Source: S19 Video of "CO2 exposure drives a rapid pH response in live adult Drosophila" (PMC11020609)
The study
The authors expose living, intact adult female flies to a one-minute pulse of 100% CO2 and follow intracellular pH in the ovary with a genetically encoded sensor. They compare control flies with flies lacking Imaginal disc growth factors (Idgf-null).

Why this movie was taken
It is one of the Idgf-null recordings. The fly is glued ventral side down, slightly flattened, and imaged by confocal microscopy through the abdominal cuticle. The ubiquitously expressed, membrane-tethered sensor tpHusion carries superecliptic pHluorin (green, brighter at higher pH) and FusionRed (magenta, relatively insensitive to pH); the two channels are merged in a single panel. The yellow line marks the measured region in the main-body follicle cells of an egg chamber. Muscle peristalsis can move the egg chambers. One frame every 15 s for 10 min (printed clock 00:00 to 10:00); by the stated protocol CO2 is on from 1 to 2 min. Scale bar 50 µm.

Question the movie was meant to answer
Do the green and magenta signals in the follicle cells change during the recording, and if so when and how?

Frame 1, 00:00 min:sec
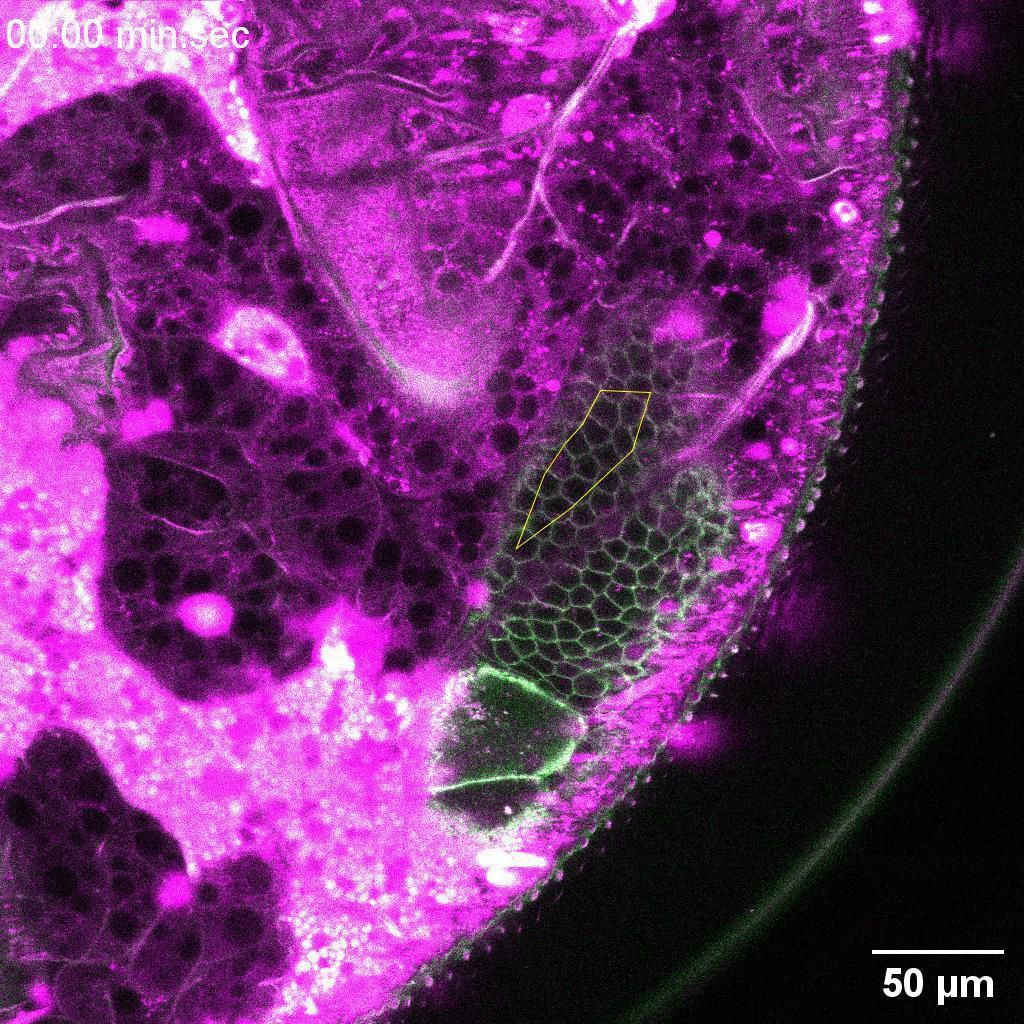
The follicle cells are at their resting pH, before any CO2, and pHluorin already traces their borders as a honeycomb. They form a one-cell-thick epithelium around the germline, and here we see it face on. Beside them, a few much larger, strongly outlined compartments are probably nurse cells, cut through where the optical plane dips below the epithelium. Rounded dark inclusions in the surrounding lobes are probably lipid droplets in fat body, and the branching tubes look like tracheae, which carry gas from the spiracles almost directly to the tissues.

That air supply is what the experiment exploits. CO2 crosses membranes readily, and its hydration, sped up by carbonic anhydrase, releases protons inside cells. Buffering, acid extrusion and CO2 washout oppose the acid load. Protonation dims pHluorin, while FusionRed serves as the reference for focus and movement. The pulse also displaces oxygen, so it is not a pure acid challenge. Idgfs are secreted chitinase-like proteins, and this fly tests whether the response changes without them.

Within the outlined area pHluorin is weaker than in neighbouring follicle cells, more likely from depth or tilt than from a lower pH. One frame gives a baseline, not an absolute pH.

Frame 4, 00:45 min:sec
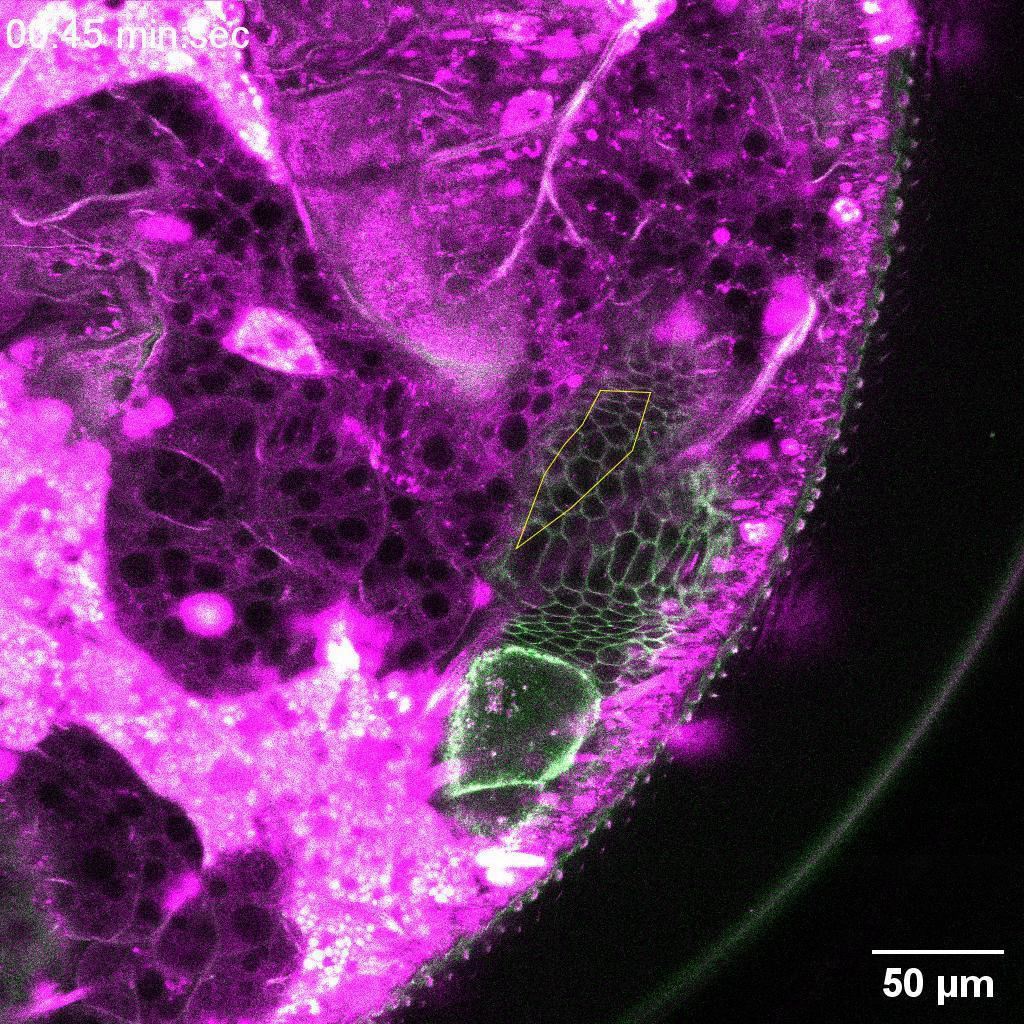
The follicular epithelium is still at its resting pH, because CO2 is not due until 01:00, but muscle contraction is now moving it. The egg chamber drifts slightly through 00:30. By 00:45 the follicle cells next to the large, probable nurse-cell compartments look squeezed into thin rows, while those farther along the chamber look drawn out. Nearby lobes and the large tapering structure shift too, so the pull probably comes from the muscular sheaths of the ovary, or from gut or body-wall muscle. Part of the distortion may come from the tissue moving while each image was scanned, so it is not reliable evidence that the cells changed shape.

pHluorin still lines the cell borders, with no tissue-wide dimming to suggest acidification before the pulse. The fixed outline now covers partly different cells at a slightly different depth, so small changes inside it reflect motion at least as much as pH.

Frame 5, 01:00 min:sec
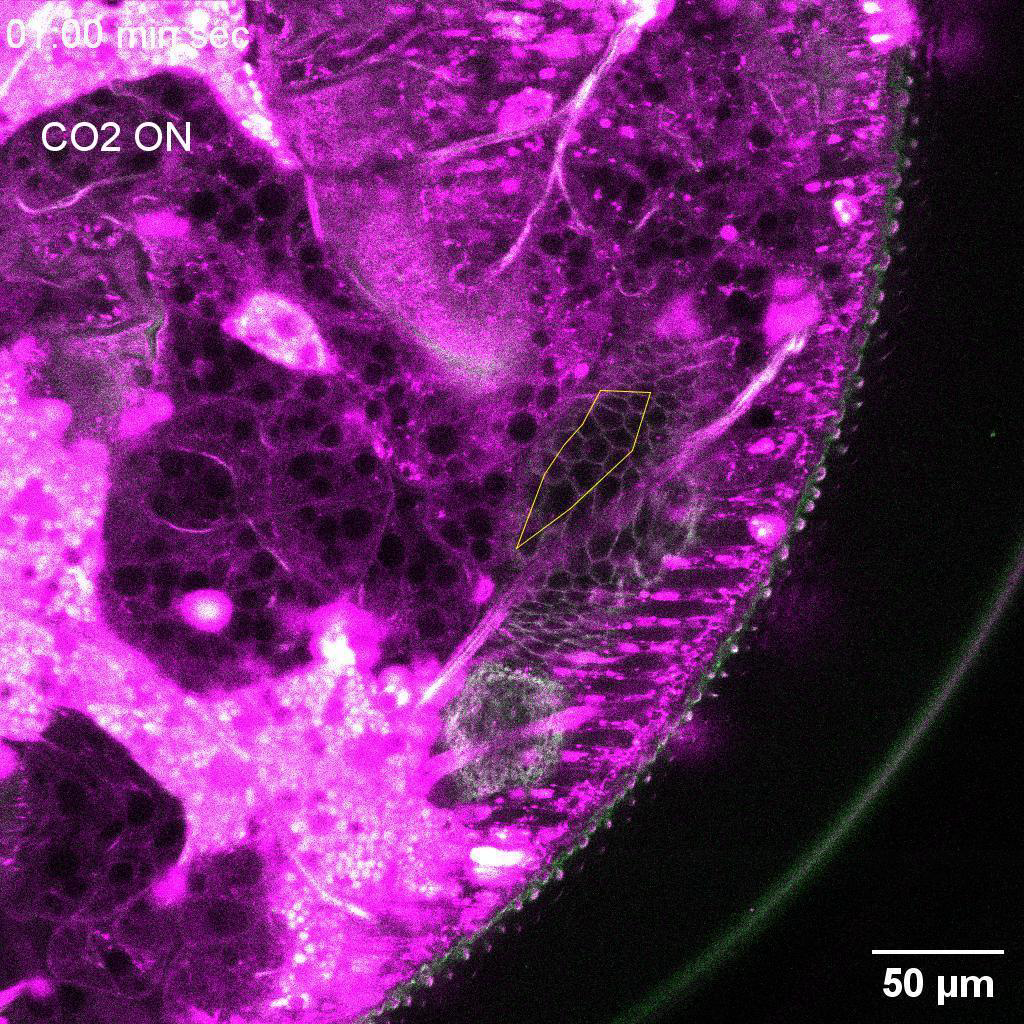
The follicle cells are probably acidifying as the CO2 pulse begins. pHluorin drops sharply along their borders, inside and outside the outlined area, and the honeycomb shifts from mostly pHluorin to a nearly even mix with FusionRed. The probable nurse-cell compartment shows the same shift. The weak pHluorin-channel signal from the cuticle edge and the arc outside the fly persists, arguing against a general loss of detection. A fall this soon after gas onset would fit CO2 arriving through the tracheae, crossing membranes and releasing protons faster than the cells can buffer or export them.

Movement complicates the size of the drop. Body-wall tissue, probably muscle, and a trachea-like tube now cross the egg chamber, and the large compartment has lost its crisp rim for a grainy face, so the plane grazes its surface. Depth alone should dim both reporters, but overlying FusionRed-rich tissue also lowers their ratio. Whether CO2 caused this movement is unclear, since it began before the pulse.

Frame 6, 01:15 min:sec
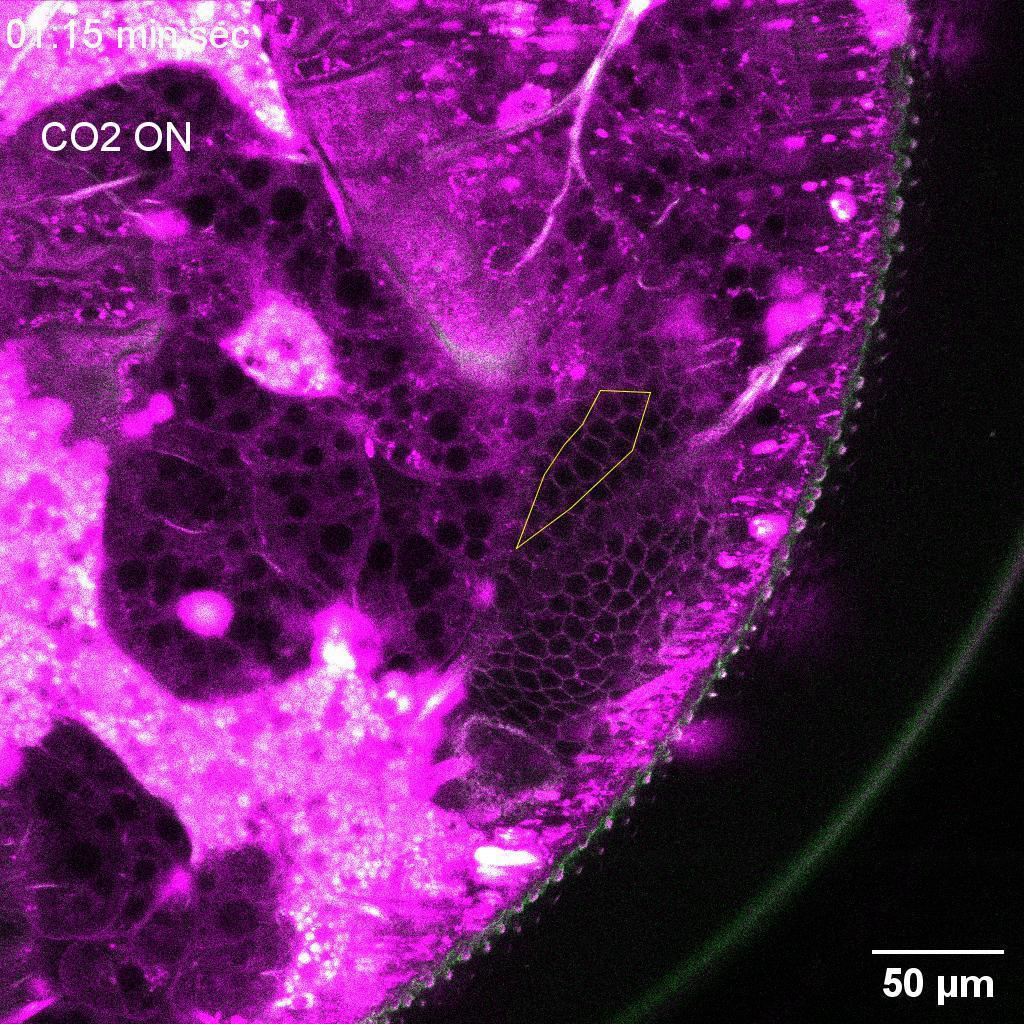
The follicle cells have acidified further, and the case is now much stronger than at 01:00. pHluorin has almost vanished from their borders, inside and outside the outlined area, while FusionRed still traces a complete honeycomb. The strand that crossed the egg chamber has largely cleared it and the borders are crisp, so overlying tissue or lost focus cannot easily explain the selective loss. The cuticle edge keeps its pHluorin-channel signal, so detection has not failed. The rim of the probable nurse-cell compartment shifts toward FusionRed too, suggesting that germline and epithelium share the acid load.

Within about 15 s of gas onset, incoming CO2 is probably generating protons faster than buffers and acid exporters can remove them. Idgfs are therefore not needed for this fall, though its size must be compared with controls.

The squeezed rows are regular polygons again, so that distortion was reversible. The tissue still shifts, and the outline again covers partly different cells.

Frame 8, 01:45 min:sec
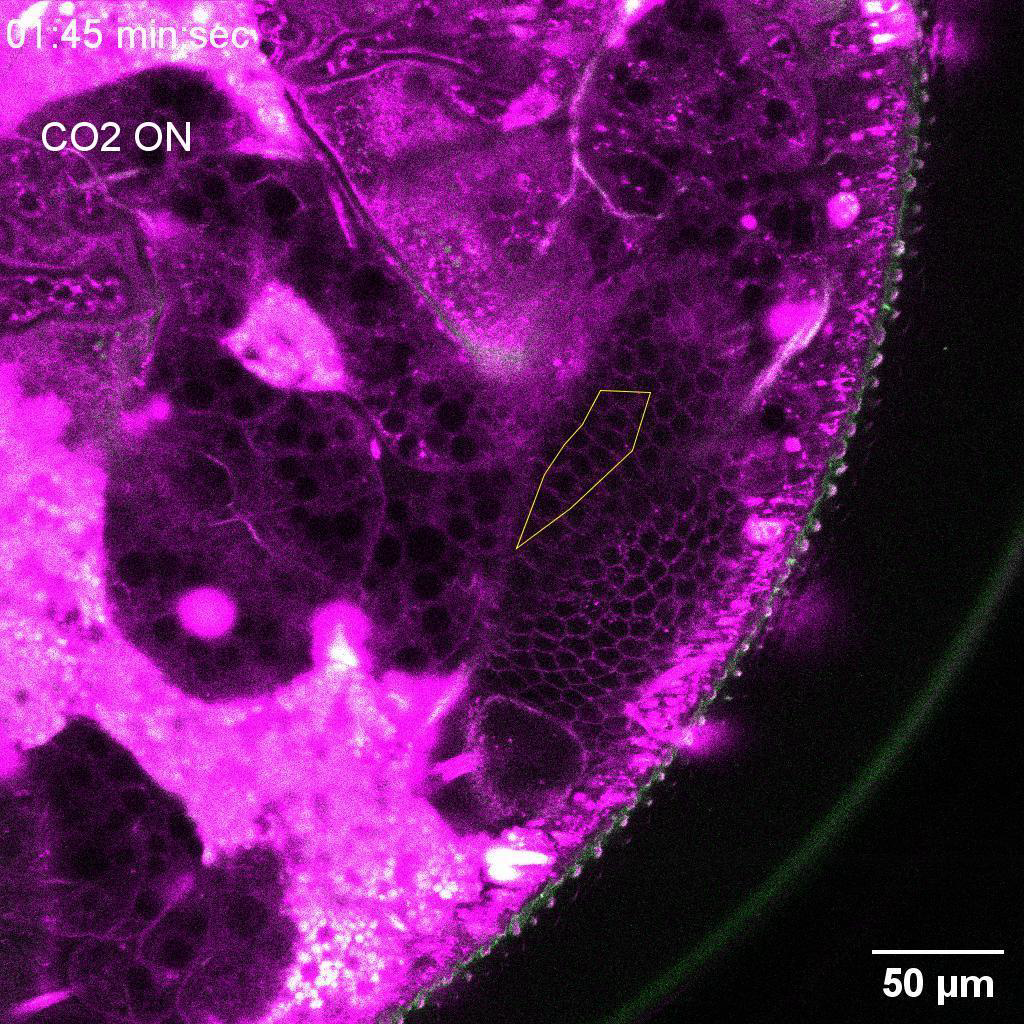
The follicle cells sink slightly deeper into acid load and then reach a floor while CO2 remains on. Relative to FusionRed, pHluorin in the measured cells falls from about a third of its starting level at 01:15 to about a quarter by 01:45, most of that by 01:30. CO2 supply is probably now holding the acid load against buffering and acid export. However, superecliptic pHluorin is dim in its acid-quenched state, so a pH plateau and a further slow fall would look much alike.

FusionRed also weakens, by about a quarter to a third across the honeycomb since the start. Depth, signal crossing between channels or mild pH sensitivity could contribute, but the loss of pHluorin is far larger. The tissue around the fatty lobes loses pHluorin too, so the acid load is not confined to the ovary.

The abdominal wall now bulges outward, by about 4 µm at 01:45, and the tip of the tapering structure has swung about 30 µm toward the cuticle since 00:30. Muscle losing tone under CO2 is a likely cause, though movement of the organs began before the pulse. The probable nurse-cell compartment regains a clear rim around a dark interior, meaning it is cut deeper.

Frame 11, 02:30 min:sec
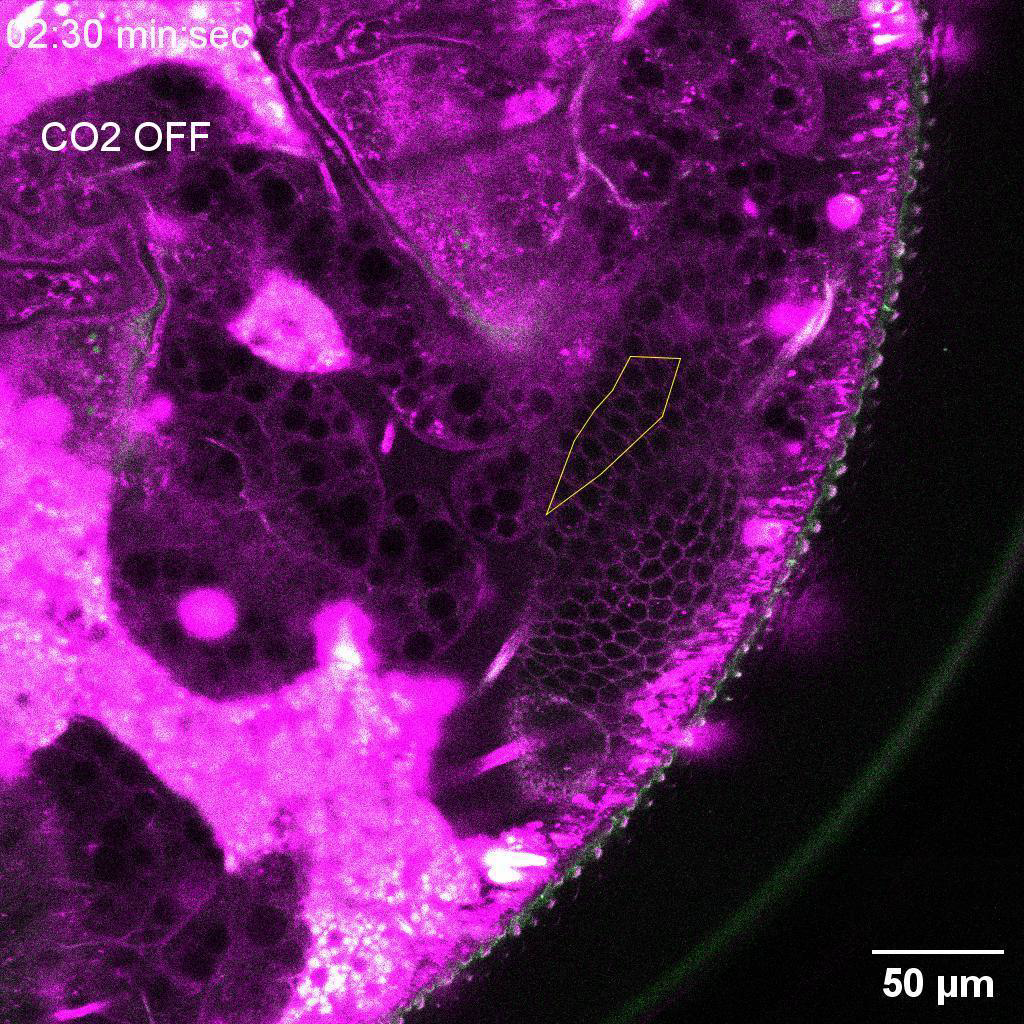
The follicle cells have begun to shed their acid load, starting almost as soon as CO2 goes off at 02:00. pHluorin is lowest at 01:45 to 02:00, edges up by 02:15, and by 02:30 the measured cells reach about 40% of their starting reporter balance, the honeycomb near the probable nurse-cell compartment about a third. FusionRed changes little over this half minute and the ovary is nearly still until 02:15, so the gain is not simply a change of plane. It is faint, and the borders still look mostly FusionRed.

Such an early turn fits CO2 leaving through the tracheae and letting bicarbonate recapture protons, with acid exporters probably helping. The cells are nevertheless still strongly acid-loaded, because CO2 dissolved in tissue and hemolymph takes time to clear.

The abdominal wall bulges most at 02:00 to 02:15, about 6 µm beyond its resting position, so the body wall has not yet regained its tone or shape. By 02:30 the ovary shifts: a gap widens beside the fat body, the probable nurse-cell compartment again shows a grainy, grazed face, and the outline has been moved with the egg chamber.

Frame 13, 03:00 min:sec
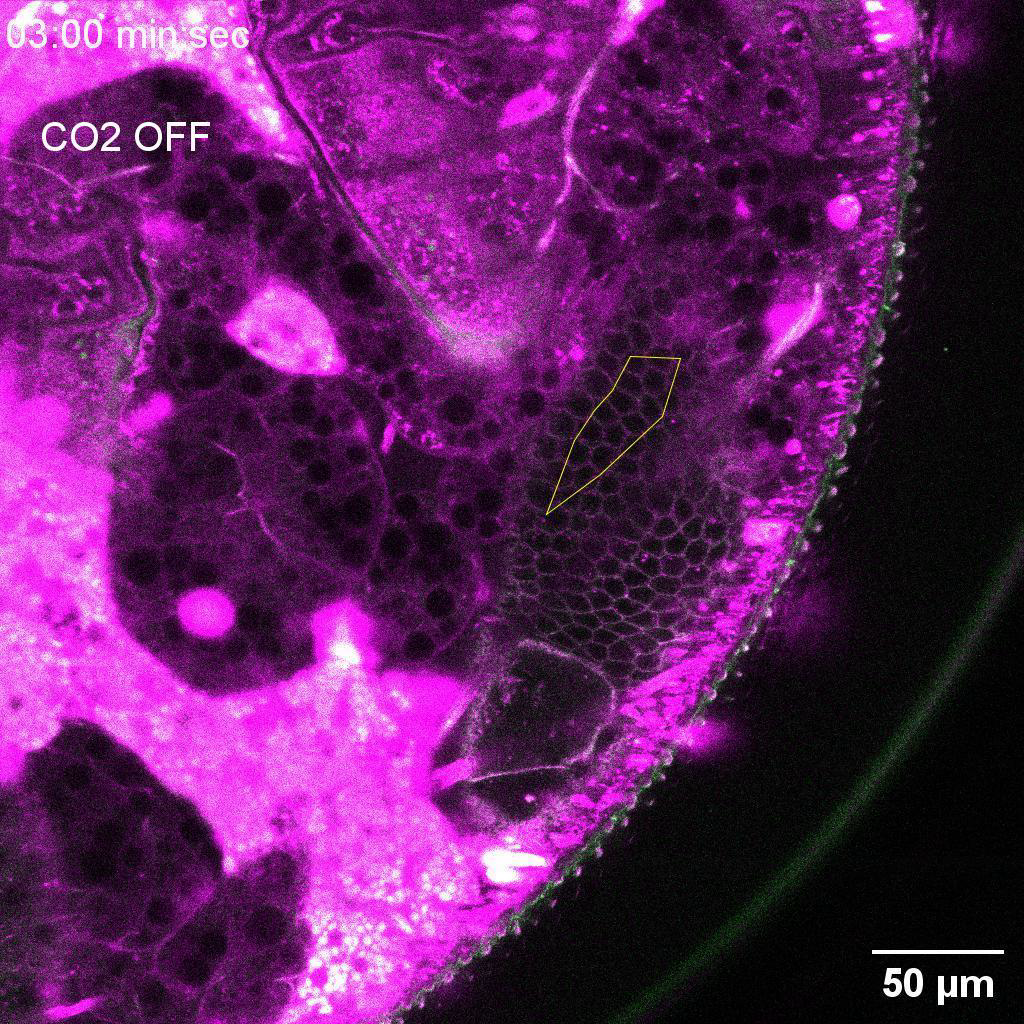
The follicle cells keep recovering from the acid load and reach about half of their starting reporter balance by 03:00. Between 02:30 and 03:00 their borders change from mostly FusionRed to a paler mix as pHluorin returns, continuing the faint rise already under way at 02:15. The change is easiest to see in the honeycomb next to the probable nurse-cell compartment, where the signal is stronger, but the measured cells gain by a similar proportion. That compartment's rim brightens too, though it is also cut deeper again. pHluorin rises relative to FusionRed in the fat body as well, so the recovery is not confined to the ovary.

The climb is much slower than the fall, which was nearly complete within about 30 s of gas onset. CO2 must first clear from the tissue, and pHluorin responds weakly at low pH. Washout and acid export cannot be separated here, but Idgfs are not required for recovery to start.

The egg chamber shifts again, so depth may alter overall brightness, but it would not readily explain a change in reporter balance across several tissues.

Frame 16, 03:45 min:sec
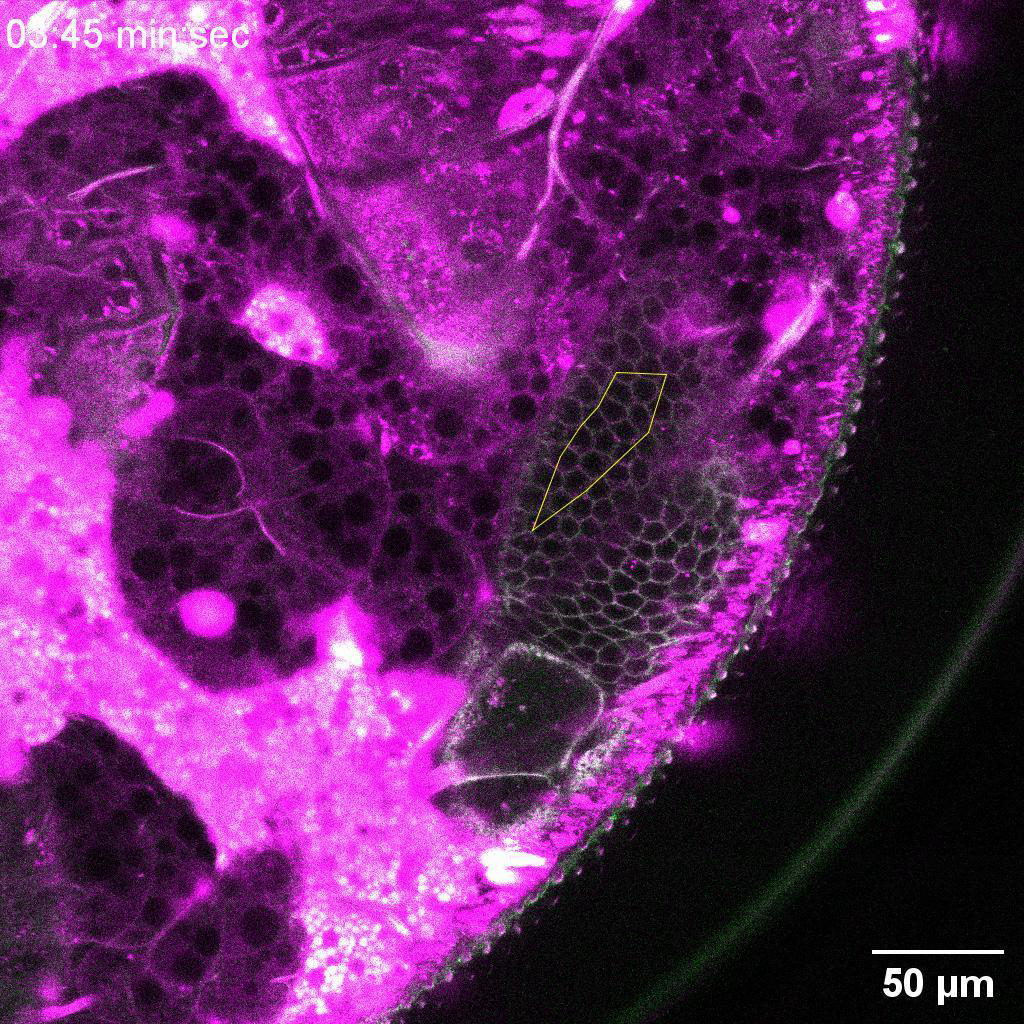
The follicle cells keep recovering from the acid load, and the measured cells have regained nearly four-fifths of their starting reporter balance. Their borders gain pHluorin by nearly equal steps every 15 s from 03:00, in parallel with the rest of the honeycomb. The rise continues through 03:30 with the egg chamber almost still, so the larger shift by 03:45, when the outline is moved with it, cannot account for it. The rim of the probable nurse-cell compartment and the grainy tissue beside it follow the same trend.

CO2 washout is probably drawing bicarbonate and protons back into CO2 and water. Acid export may help: in other work, proton-pumping V-ATPases were located in the lateral and apical membranes of follicle cells (PMC4302609).

The lipid-rich fat-body lobes still look mostly FusionRed, as they did before CO2. Their pHluorin had dipped by roughly a third relative to FusionRed in the clearest lobe, and that balance is now back near its start, ahead of the follicle cells. The oval body beside them shows pale granules, perhaps because it is cut at a new depth.

